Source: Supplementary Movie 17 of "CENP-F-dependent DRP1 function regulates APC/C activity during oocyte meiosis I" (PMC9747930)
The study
The authors deplete or overexpress proteins in mouse oocytes maturing in culture, by antibody-based degradation or mRNA injection, and follow cell cycle regulators during the first meiotic division.

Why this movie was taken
It is the Apc2 overexpression condition in a set of three; the other two movies show a control mRNA-injected oocyte and an oocyte injected with Apc2 plus Drp1 mRNA. APC2 is a subunit of the anaphase-promoting complex/cyclosome (APC/C), a ubiquitin ligase. The oocyte was injected with Apc2 mRNA and with mRNA for mCherry-securin (red), whose brightness reports the amount of tagged securin. Securin is an inhibitor of separase, the enzyme that cleaves cohesin. Single panel, red channel only; chromosomes and spindle are not labelled. Live confocal imaging with a 40x objective. The printed clock gives time after nuclear envelope breakdown (h:m), from 00:00 to 09:48 over 30 frames (about 20 min apart if evenly spaced). No scale bar in the frames.

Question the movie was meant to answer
How does the mCherry-securin signal behave over time in an oocyte with extra APC2?

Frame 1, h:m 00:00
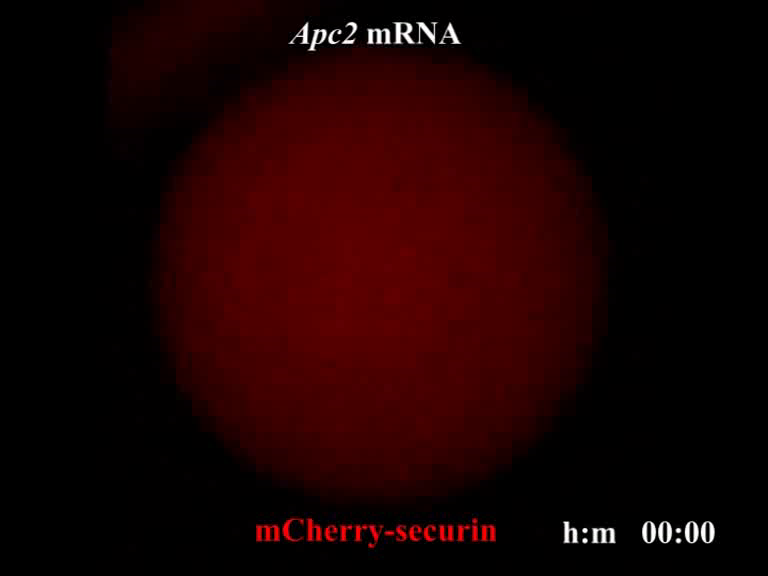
The cell is a fully grown mouse oocyte that has just re-entered meiosis I, its nuclear envelope having broken down at time zero by the clock. Over the following hours such an oocyte normally builds a spindle, aligns its paired homologous chromosomes and moves the spindle to the cortex. Securin binding and cyclin B1-Cdk1 together hold separase inactive, either being enough on its own in meiosis I (PMC12017502), so cohesin on the chromosome arms stays intact. APC/C with its co-activator Cdc20 later ubiquitinates securin and cyclin B1; the proteasome destroys them, separase is freed, homologues part and a small polar body is extruded. In mouse oocytes that destruction starts in late prometaphase, before alignment is complete, and more than two hours ahead of separase activation (PMC8280194). APC2 is the cullin subunit of APC/C's catalytic core, so the experiment asks whether extra APC2 changes when, or how far, securin is lost. The tagged securin reports a balance between translation from injected mRNA and destruction.

At this moment the oocyte already holds a modest pool of mCherry-securin, spread diffusely through a round, undivided cell. No nucleus-sized region stands out as brighter or darker, which fits an open nucleus, though this blurred image could miss one. There is no visible polar body. One dim frame cannot say whether securin is low because synthesis has only begun or because APC/C is already trimming it; the trend will have to tell.

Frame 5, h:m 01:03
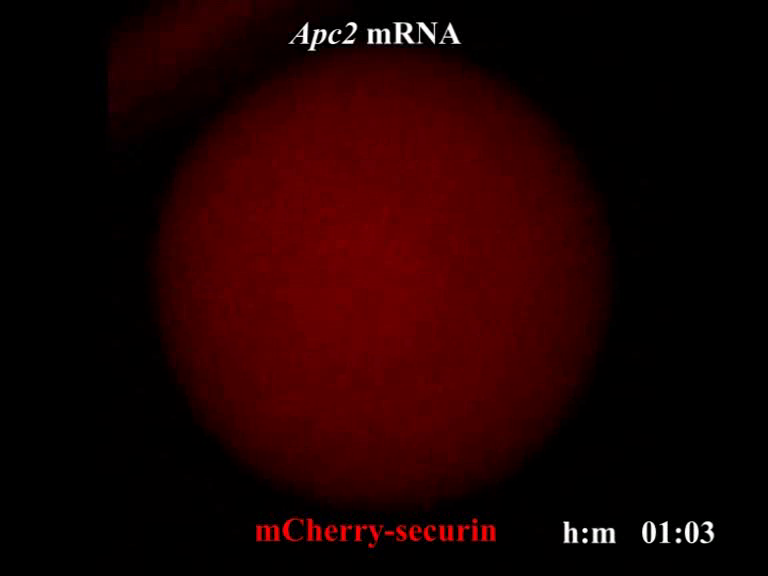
The oocyte is gaining mCherry-securin slowly, so translation of the injected mRNA is outpacing destruction. The diffuse signal rises modestly but steadily over the first hour across the whole cell, with no local accumulation, as expected for a soluble protein made throughout the cytoplasm. Late-folding mCherry on securin made earlier could add to the rise. A neighbouring cell at the edge of the field also brightens, so a small imaging drift cannot be excluded, although it may simply carry the same reporter.

This tilts the question left open at time zero toward a pool still building up. Extra APC2 has not caused net securin loss this early, though some turnover could be hidden beneath synthesis. In mouse oocytes at this stage, kinetochores generally lack stable attachments and the checkpoint restrains APC/C-Cdc20; a surplus of one subunit probably does not override that. The oocyte remains round and undivided.

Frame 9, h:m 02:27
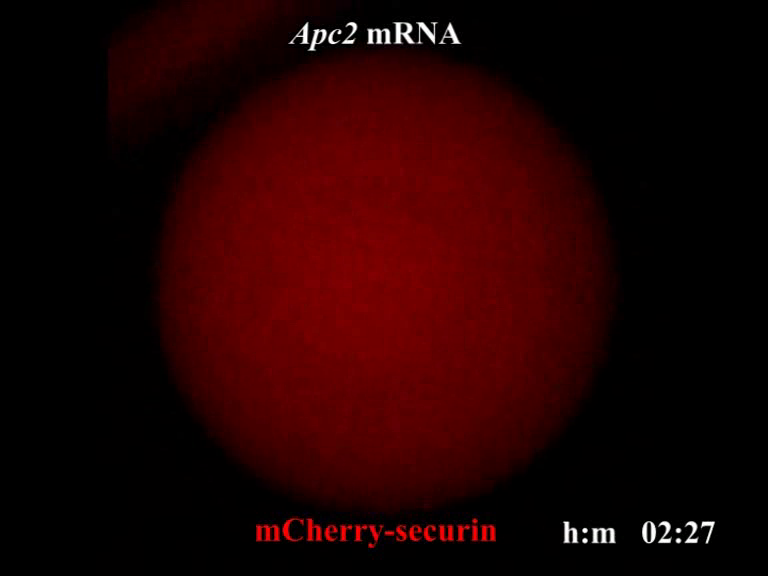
The oocyte is still adding to its mCherry-securin pool, so synthesis keeps a small lead over destruction through the second hour and beyond. The diffuse signal climbs about 12% between 01:03 and 02:27, a little less steeply than in the first hour and with no real dip along the way. The neighbouring cell brightens by about the same fraction. It may be accumulating the same reporter, but its behaviour cannot rule out imaging drift.

So extra APC2 has still not produced net securin loss well into the period when, in other mouse oocytes, the spindle is assembling and bivalents are making unstable attachments. APC/C-Cdc20 is probably still restrained by the checkpoint, and added cullin subunit may be of little use without its partner subunits and an available co-activator. The slowing rise could equally reflect weaker translation or some ongoing turnover; in early prometaphase such turnover has been attributed to APC/C with its other co-activator, Cdh1 (PMC8280194). The matched control oocyte's pool also rises through these hours, so accumulation itself is not peculiar to extra APC2. The oocyte remains round, with no polar body.

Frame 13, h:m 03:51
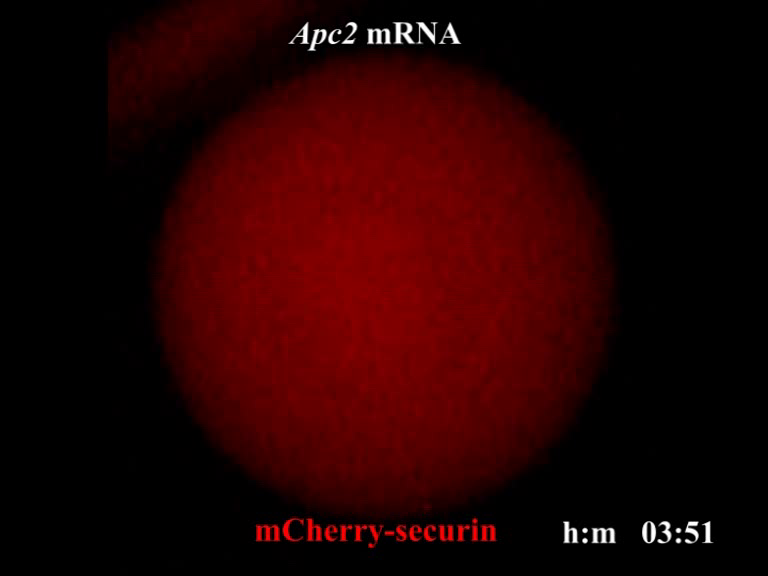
The oocyte is still enlarging its mCherry-securin pool, though more slowly than in the first hour, so translation keeps a shrinking lead over destruction. The diffuse signal gains about 8% between 02:27 and 03:51, most of it by 03:09. The 03:30 image repeats the one at 03:09, so the apparent levelling rests on a single fresh time point at 03:51 and is too little to call a plateau. The mottled texture at 03:51 is most likely image noise, not securin clustering.

A slowing rise could mean that the injected mRNA is being translated less efficiently, or that APC/C turnover is rising towards the rate of synthesis. Bleaching could also bend the curve. In other mouse oocytes, bivalents are still being aligned and kinetochore-microtubule attachments are still maturing around now, with much of the securin loss coming hours later. A gradual onset of APC/C activity is therefore possible but not shown. What the movie does show is that extra APC2 has not triggered a premature collapse of securin by nearly four hours. Separase is probably still inhibited, and the oocyte remains round and undivided.

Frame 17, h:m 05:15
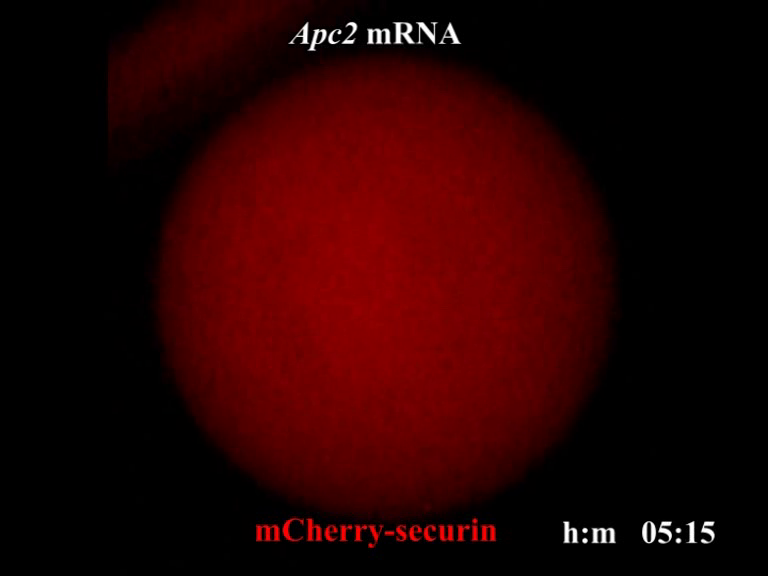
The oocyte has kept adding mCherry-securin and only now reaches the top of its climb, with synthesis and destruction coming into balance. The diffuse signal gains about another 8% between 03:51 and 04:54, reaching roughly one and a half times its starting level. It is unchanged at 05:15, but that image repeats the one at 04:54, so how long the balance lasts cannot yet be judged. Bleaching or a fading mRNA supply would not produce that gain, so the reporter was still being made faster than it was lost until nearly five hours.

At about five hours after nuclear envelope breakdown, extra APC2 has still not brought on early net securin loss. In other mouse oocytes, tagged securin likewise accumulates until roughly six to seven hours and then declines sharply (PMC8358270), and Cdc20 becomes APC/C's main co-activator at about six hours (PMC8280194). If that programme is intact here, the levelling could be the turning point before decline, but nothing yet shows it. The oocyte remains round with no polar body, consistent with separase still being restrained.

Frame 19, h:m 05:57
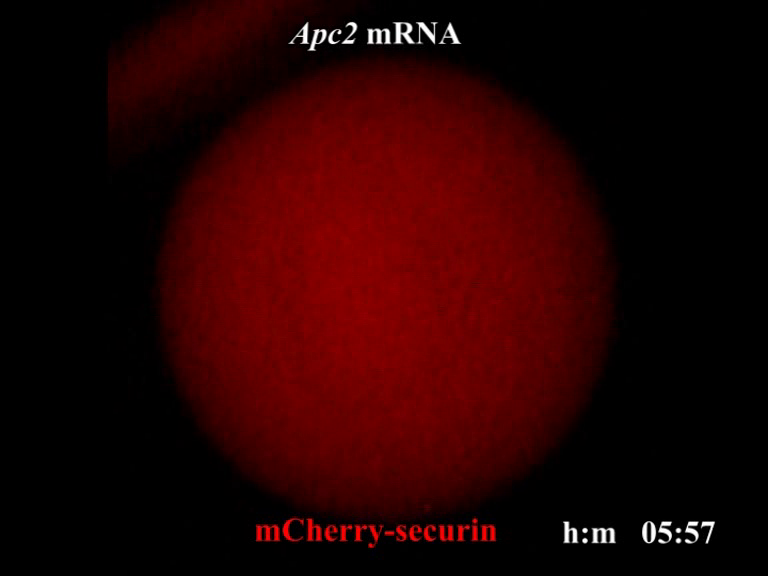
The oocyte's mCherry-securin pool has stopped growing and may be starting to shrink, which would mean destruction is just overtaking synthesis. The diffuse signal is about 1% lower at 05:36, too little to count, and about 5% below its peak at 05:57. The neighbouring cell is slightly brighter at 05:36 and then also dims by 05:57, so it does not help to exclude a small drop in illumination. The change needs a continued fall to confirm it.

If real, the likeliest cause is APC/C-Cdc20 becoming more active, letting ubiquitination and proteasomal destruction outrun translation. In other mouse oocytes this switch comes at about six hours, in late prometaphase, and first removes the excess securin that is not bound to separase (PMC8280194). Waning mRNA translation with ordinary turnover, or bleaching, could give the same slight loss. Any decline is gradual and cell-wide, so extra APC2 has not produced an abrupt collapse by six hours. The oocyte is still round without a polar body, and most of its tagged securin remains, probably enough to keep separase largely inhibited.

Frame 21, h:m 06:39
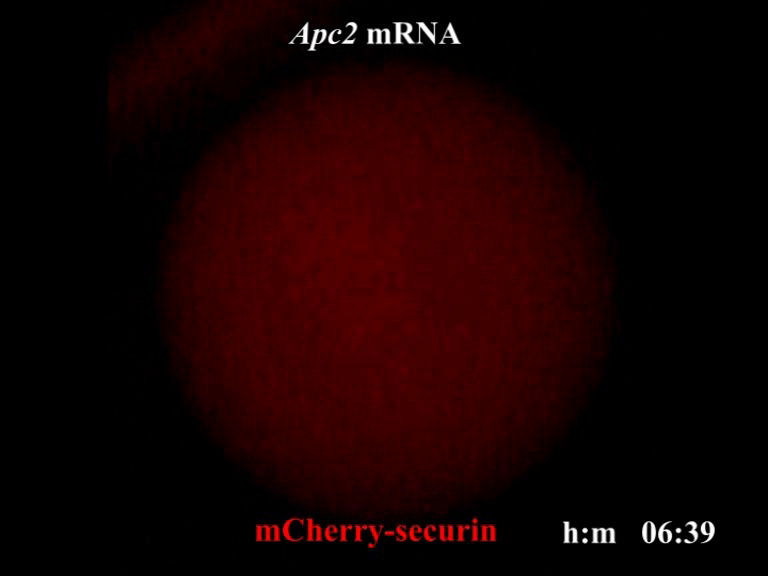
The oocyte is now destroying mCherry-securin much faster than it makes it. The diffuse signal falls by about 14% at 06:18 and then more steeply by 06:39, to roughly 60% of its 05:57 display brightness. The slight dimming in the last note was therefore probably the onset of a real decline, which is no longer gradual. Bleaching or fading translation would hardly turn hours of net gain into so steep a loss, so APC/C-Cdc20 has most likely become active and is feeding securin to the proteasome.

The loss is cell-wide, the signal keeping the same distribution as it dims. The neighbouring cell dims by nearly the same fraction, either because it is degrading the same reporter in near synchrony or because illumination or focus changed; two successive falls favour degradation without proving it.

In the study's matched control oocyte the pool is still near its maximum at this clock time, so loss has begun earlier here. That is what extra APC2 would be expected to do, but it is one oocyte of each kind. In other mouse oocytes securin loss normally starts at around six to seven hours (PMC8358270), so this onset is not outside the usual range. The oocyte is still round without a polar body, and the remaining securin, with cyclin B1-Cdk1, may still restrain separase.

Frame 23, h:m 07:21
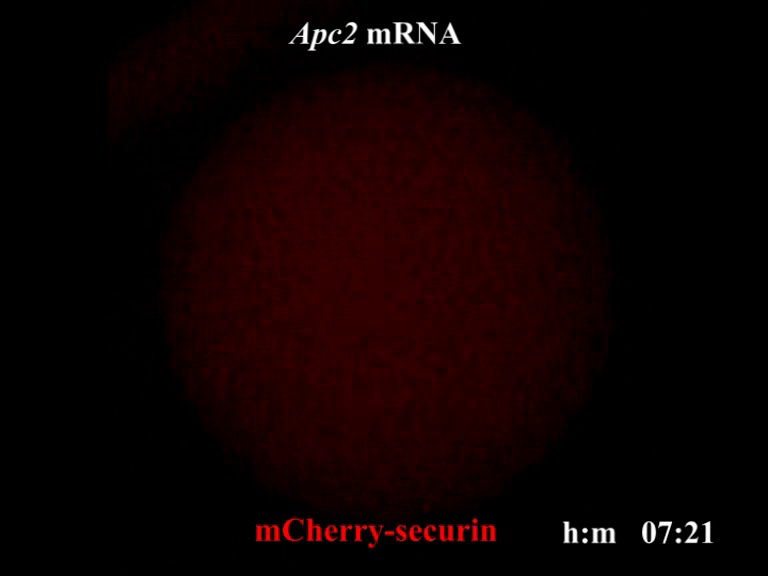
The oocyte keeps destroying mCherry-securin, and the pool is now much smaller. The diffuse signal drops clearly by 07:21 to just under two-thirds of its 06:39 display brightness, or about one-third of its peak. The apparent pause at 07:00 is not biology, because that image repeats the one at 06:39.

A loss that continues for over an hour fits sustained APC/C-Cdc20 activity better than a passing dip in illumination. The neighbouring cell dims again as well, so it is probably degrading the same reporter, although a shared imaging decline is not fully excluded.

Securin remains diffuse through the cell, with no region spared. The oocyte remains round with no visible polar body. In other mouse oocytes separase becomes active more than two hours after securin destruction starts, within about half an hour of polar body extrusion (PMC8280194). Here net loss has run for roughly an hour and a half, so the oocyte is probably nearing that point, but with chromosomes unlabelled, anaphase cannot be seen.

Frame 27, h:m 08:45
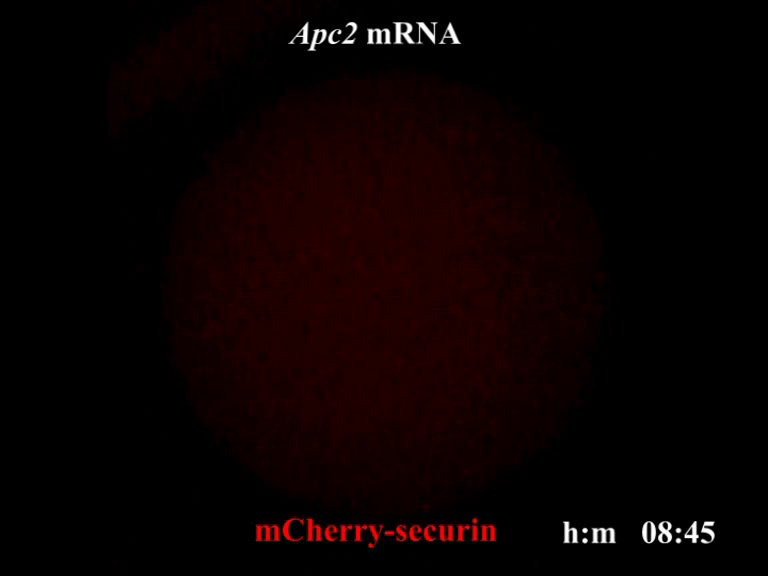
The oocyte has destroyed most of its mCherry-securin, and the loss is now slowing to a low floor. The diffuse signal falls again by 07:42, slightly more by 08:03, and hardly changes from then to 08:45, leaving a faint, even haze. The steep phase of loss therefore lasted roughly two hours from about 06:00, as expected if active APC/C-Cdc20 runs down its substrate until little is left. The remaining haze could be new securin made and destroyed at matching rates, undegraded protein, or autofluorescence. A stall in APC/C activity is also possible, because the floor's true level is unknown.

At this low securin, separase is probably largely free if cyclin B1 has fallen too, and other mouse oocytes would be parting homologues and extruding a polar body. Here the cell still looks round and undivided, although a polar body outside the focal plane, or too dim to see, could be missed.

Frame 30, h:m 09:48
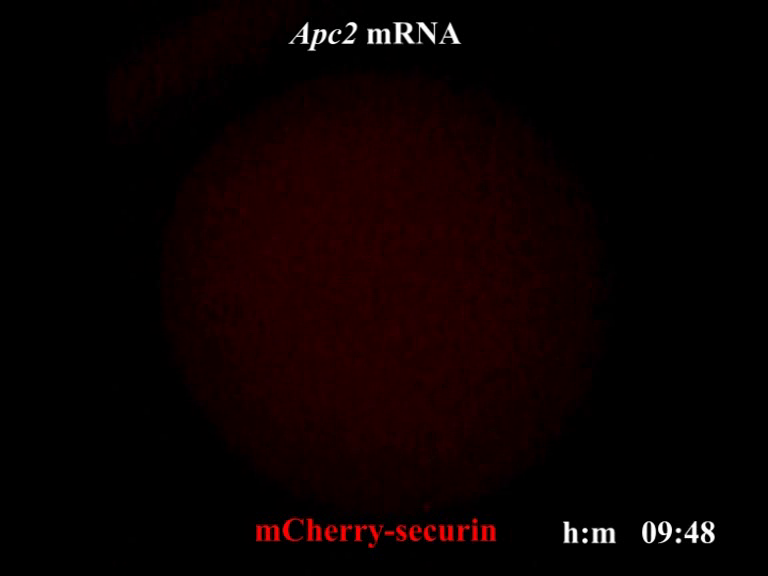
The oocyte is keeping mCherry-securin at its low floor, with no clear loss or recovery: the faint, even haze at 08:45 is little changed through 09:48, and the small differences are no larger than those between neighbouring frames. The floor, about a quarter of peak display brightness, has now lasted since about 08:03. APC/C probably remains active enough to remove new securin as it is made, although exhausted translation would look the same. In other mouse oocytes, securin builds up again once APC/C is inhibited on entry to meiosis II; this oocyte shows no sign of that yet.

Across the movie, then, securin rises until nearly five hours, levels briefly, falls steeply from about 06:00 and stays low. The study's matched control oocyte peaks only at about 07:40 and still holds about half its peak at 09:48, a level this oocyte passed by about 07:20. Extra APC2 is therefore associated with an earlier fall in this pair, though single oocytes cannot prove the cause, and the control's own floor is not reached in its movie. The oocyte still looks round, with no visible polar body, so securin loss here does not by itself demonstrate that homologues separated or the cell divided.

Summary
In meiosis I, securin and cyclin B1-Cdk1 hold separase inactive until APC/C-Cdc20 marks securin and cyclin B1 for proteasomal destruction. In mouse oocytes securin loss begins in late prometaphase, more than two hours before separase becomes active (PMC8280194). The tagged pool reflects translation from injected mRNA minus that destruction. In this Apc2-injected oocyte, mCherry-securin was present at nuclear envelope breakdown (00:00) and rose, at a slowing rate, to about one and a half times its starting level by 04:33 to 04:54. It levelled only briefly, was about 5% below its peak by 05:57, then fell to roughly 60% of that by 06:39 and to about a third of its peak by 07:21. It reached a floor of about a quarter of its peak at about 08:03, which lasted to 09:48 and lies below the starting level. Every fifth image or so is a repeat, including 07:00, so times are good to about one frame. The likeliest cause is a switch from restrained to active APC/C, because bleaching or fading translation would hardly turn hours of gain into so steep a loss. The signal stayed diffuse throughout. The oocyte remained round with no visible polar body, and separase activity, cyclin B1 and chromosomes were not observed.

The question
With extra APC2, mCherry-securin accumulates for nearly five hours, levels briefly, then is lost extensively from about 06:00 and does not recover by 09:48. The movie answers clearly for this single oocyte: 00:00 and 04:33 show the rise, 05:57 the start of the decline, 07:21 the steep loss, and 09:48 the sustained low level. The companion movies add what APC2 may do. The matched control oocyte peaks at about 07:40 and still holds about half its peak at 09:48, so the fall comes roughly two hours earlier with Apc2. With Apc2 plus Drp1 the pool peaks at about 05:57 and declines only slowly, to about 70% of its peak by 09:48. These are one oocyte each, a control oocyte from another experiment in the study begins to fall by about 07:00, and published onsets are around six to seven hours (PMC8358270). The comparison therefore suggests an earlier fall but needs many oocytes quantified; the depth of loss cannot be compared because the control is still falling. APC2 overexpression itself is not shown here.

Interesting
First, no polar body appears nearly two hours after securin reaches its floor. Division may be delayed or blocked, or the polar body may be out of focus or too dim. Confidence in a real failure is low: another oocyte given Apc2 mRNA, followed with tagged cyclin B1, loses that protein by about 08:00 and has a polar body by about 09:00, whereas a control oocyte in the securin assay also shows none in view well after its fall. Labelling chromosomes and membrane, taking z-stacks and imaging longer would test it.

Second, securin shows no recovery by 09:48, although tagged cyclin B1 in that other Apc2 oocyte is already rising again by about 09:30. APC/C may stay active here, or the injected mRNA may be exhausted. Confidence is moderate for the lack of recovery and low for its cause. Adding a proteasome inhibitor at the floor should restore the signal only if translation continues; a non-degradable securin would control for bleaching.

Third, the neighbouring cell follows nearly the same course, rising, then falling by about the same fraction at the same times. It may carry the reporter and follow a similar meiotic timer, or illumination or focus may have changed for both. Confidence in a shared timer is low, because its treatment is unknown. A co-injected stable fluorophore, measured across many oocytes, would separate these.

